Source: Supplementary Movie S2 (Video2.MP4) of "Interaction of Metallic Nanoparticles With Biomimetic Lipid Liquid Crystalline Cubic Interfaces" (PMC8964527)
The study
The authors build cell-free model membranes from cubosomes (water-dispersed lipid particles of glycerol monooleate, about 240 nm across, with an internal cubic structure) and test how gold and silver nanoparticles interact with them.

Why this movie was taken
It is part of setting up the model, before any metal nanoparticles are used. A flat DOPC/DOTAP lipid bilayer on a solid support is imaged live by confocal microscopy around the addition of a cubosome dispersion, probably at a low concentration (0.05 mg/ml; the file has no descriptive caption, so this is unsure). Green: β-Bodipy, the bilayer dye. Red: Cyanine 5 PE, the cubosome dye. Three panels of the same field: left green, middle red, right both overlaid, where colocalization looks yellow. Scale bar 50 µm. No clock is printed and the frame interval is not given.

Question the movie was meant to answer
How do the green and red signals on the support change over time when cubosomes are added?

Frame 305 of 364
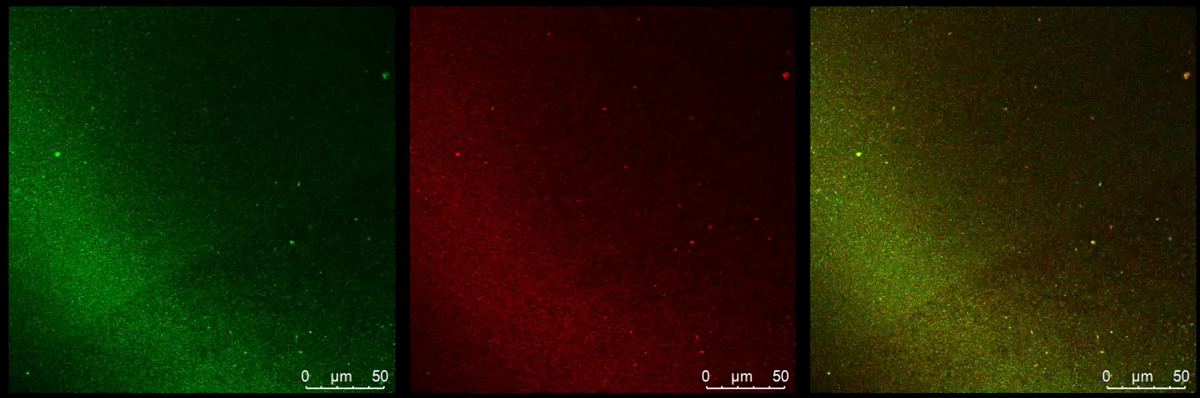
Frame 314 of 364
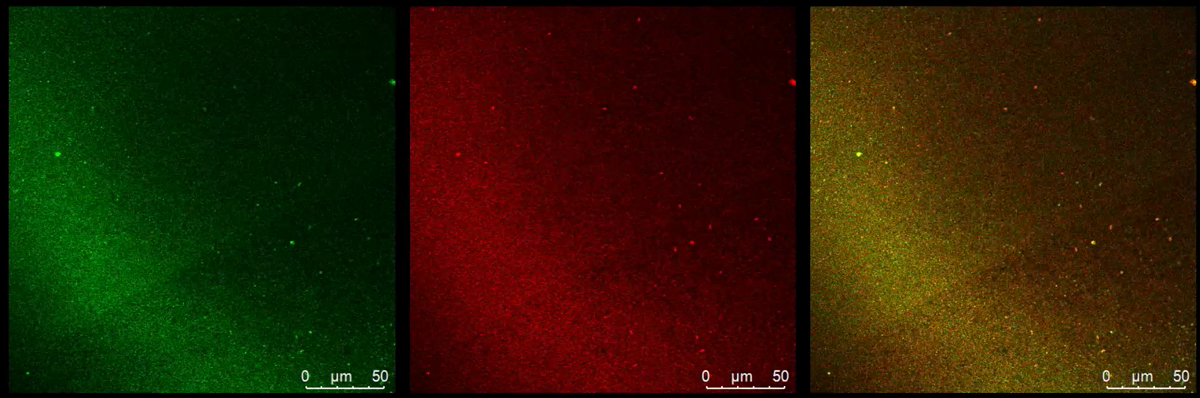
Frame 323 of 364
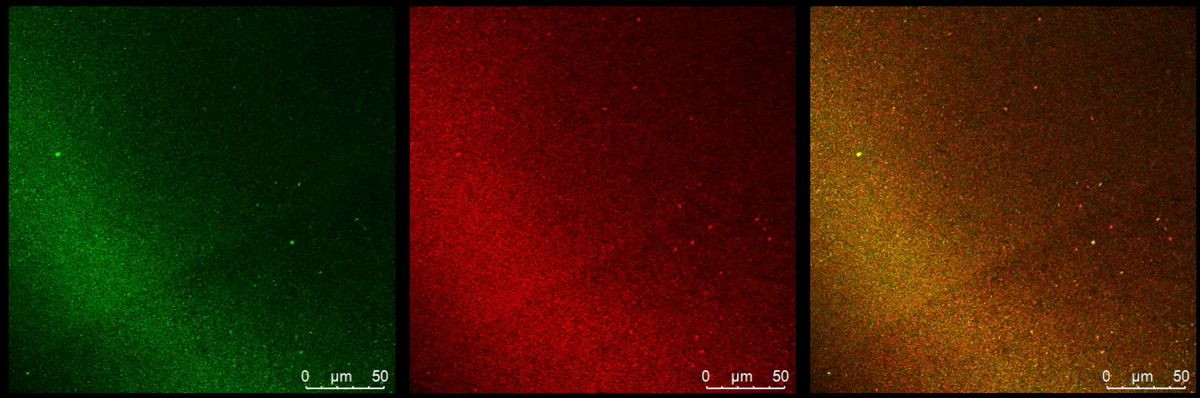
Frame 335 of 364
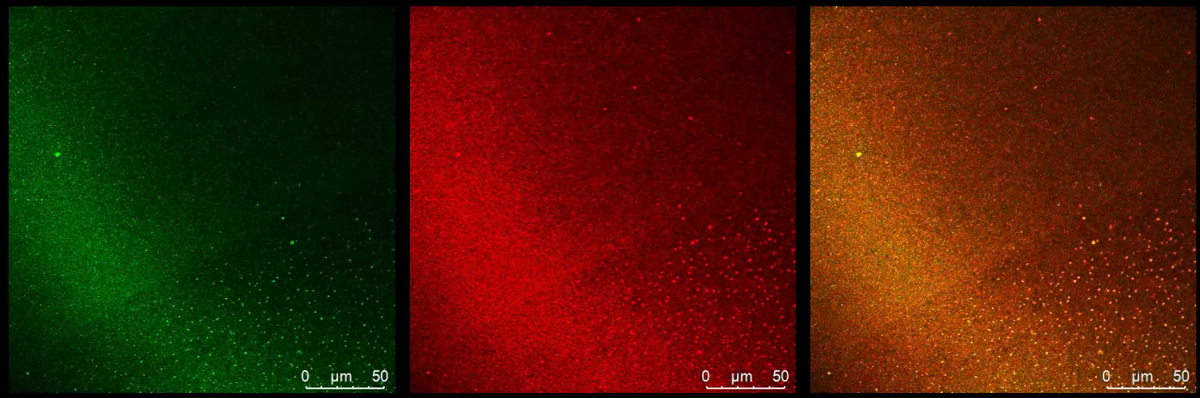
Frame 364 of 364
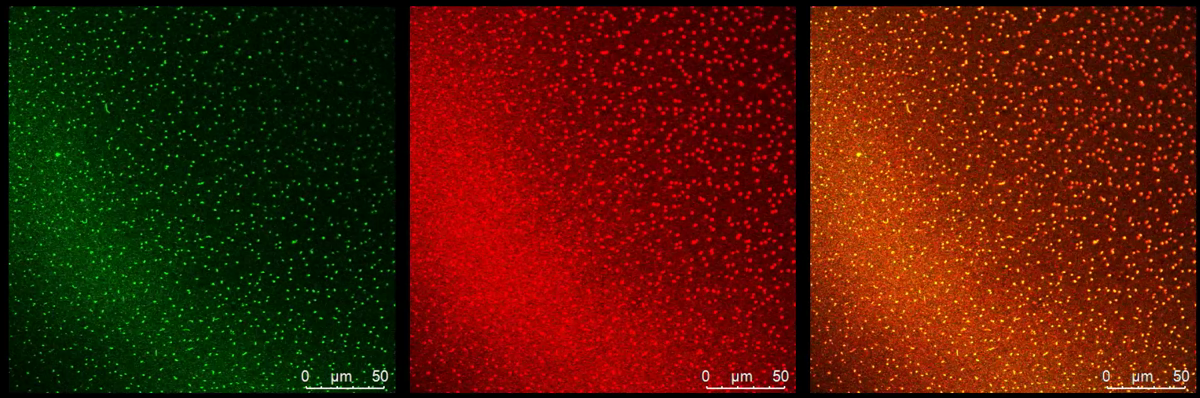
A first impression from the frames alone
A smoothly loaded sheet turns abruptly into stationary spots carrying both dyes, as if past a threshold. Seen: Cyanine 5 rises for many frames as a smooth haze with few lasting particles. Then, within a few frames in any one area, many spots appear; Cyanine 5 spots show first and β-Bodipy gathers at most of the same sites soon after. Diffuse β-Bodipy between the spots then weakens. Known (cited in the notes): cubosomes docked on a saturated supported bilayer persist and take up bilayer dye. Inference: arrival at a steady rate should add persistent spots gradually, so a delayed burst suggests either a critical loading at which excess lipid buds or condenses, or a switch from fusing to persistent docking once the sheet is full. The order, Cyanine 5 before β-Bodipy, mildly favours docked particles or lipid nuclei that then recruit bilayer lipid.

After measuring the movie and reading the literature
Loaded membrane suddenly seeds spots that then grow
In two movies, dye from added cubic-phase lipid particles first filled a flat membrane smoothly, then fixed spots started within a short span in each area and brightened gradually in both dyes; why they start is untested.

What is untested comes first. No wash-out, dose series, FRAP, height map or timestamp is available, so what starts the spots, and whether they are docked particles, clusters or buds, is inference. The one threshold test possible failed in its strict form: red and red/green at onset differ across the field.

What is seen is solid. Cubosome dye spreads through the cationic sheet as a smooth haze; stationary spots with both dyes then cover the field. The paper states this order in words and shows its ends in Figures 4B and S11, so the headline is partly known. Abruptness is exaggerated by the file, which repeats each image about four times until frame 265 and seldom afterwards. Some spots also precede frame 323: red counts go from 26 at frame 296 to 112 at 318 and 1079 at 362.

Measurement adds how spots form. In the main movie 668 of 678 sites in green and 485 of 678 in red never gain half of their final contrast in one image; simulated one-step docking gives 2 and 27. Still, 81 red sites are step-like. Video1 gives 1410 of 1522 and 1512 of 1521. Most spots therefore fill gradually. In Video1, 1494 of 1522 green sites had started by frame 100, and 1404 of those later grew at least 1.3-fold. In the main movie start and growth overlap, so growth at fixed number rests on one movie of two.

Onset comes as local haze nears its plateau, in 16 of 16 regions (0.83-1.03 of final), but that plateau may partly result from spots taking dye. It comes about 8 images earlier beyond the oblique step, as a gradient. Red leads green by about 4 images here, not in Video1, so order does not separate docking from budding. Green in the gaps falls, but it was falling before and total green is lost too. Final sites are weakly biased to brighter earlier texture in both movies; most could not be predicted.

The nearest paper opened, PMC6776645, saw full fusion first and, after saturation, longer-lived cubosomes that gathered bilayer dye. I favour saturation followed by persistent deposits that fill gradually (0.55). Repeated arrivals into clusters and uneven supply stay open. Washing out free cubosomes just before onset would decide: spots that still form must draw their lipid from the sheet.

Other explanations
1. Arrival of single self-avoiding cubosomes, each bright on landing (authors' view), about 0.15. For: opposite charges; spacing slightly more regular than a hard-core random control (8.2 against 7.5 px); 81 of 678 red sites step-like. Against: 485 of 678 red and 668 of 678 green sites show no large step. A single docked cubosome that slowly gains bilayer dye would explain green, but not the slow red.

2. Repeated arrivals building clusters at occupied sites, about 0.25; overlaps the main explanation and is not excluded. For: red keeps rising at fixed sites in Video1 (1362 of 1368 started sites). Against: needs preference for existing spots over bare sheet.

3. Late or uneven supply of free cubosomes, about 0.2. For: onset earlier in one part of the field; Figure 4B shows a red gradient. Against: haze half-times are images 93-96 everywhere, spot onset spans about 13 images.

4. Display, codec or focus artefact, about 0.05. Compression could smooth steps; of 52 candidate early landings 37 still rise by half or more in one image, a weak control because many fall at frames 315-319. Drift is negligible and Video1 repeats.

5. Pre-existing bilayer irregularities as templates: weak bias, not the cause. Sites average the 0.62 percentile of earlier green texture (738 sites; Video1 0.617); the top 100 earlier maxima hit 17% against 8.5% for random pixels.

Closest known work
Nearest, opened: PMC6776645 (Dyett et al. 2019). Same: monoolein cubosomes fuse fully with supported bilayers first; with continued supply fusion events fall, attached cubosomes last longer, bilayer dye gathers in them and cubosome dye enters the bilayer, called saturation. Its introduction cites bilayers at about 72% cubosome material. Left as new here: field-wide spot onset near the haze plateau, and gradual per-spot growth counted in two movies, in a DOPC/DOTAP sheet. Its Supplementary Fig. 12 was not seen.

PMC8964527 (source, opened): same sequence in words, read as particle deposition; no kinetics.

PMC12590531 (opened by keyword): cubosome lipid saturates cell membranes; no spot onset on a flat sheet.

PMC10249408 (abstract only): cubosomes disintegrate at the air-water interface.

Searches for buds or caps in overloaded bilayers found no direct match; coverage is limited to open papers.

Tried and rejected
Constant critical red or red/green at onset: not constant. Red first as a rule: fails in Video1. Growth only after all spots exist, in the main movie: start and growth overlap. Green conserved between sheet and spots: total green falls. One-step appearance as the general rule: rejected for most sites, but 81 of 678 red sites fit it. Templating by puncta: only 30% of 116 become final sites. Sharp onset boundary at the step: a gradient. A check printed nothing, a check stopped early, a check missed late images; checks replace them.

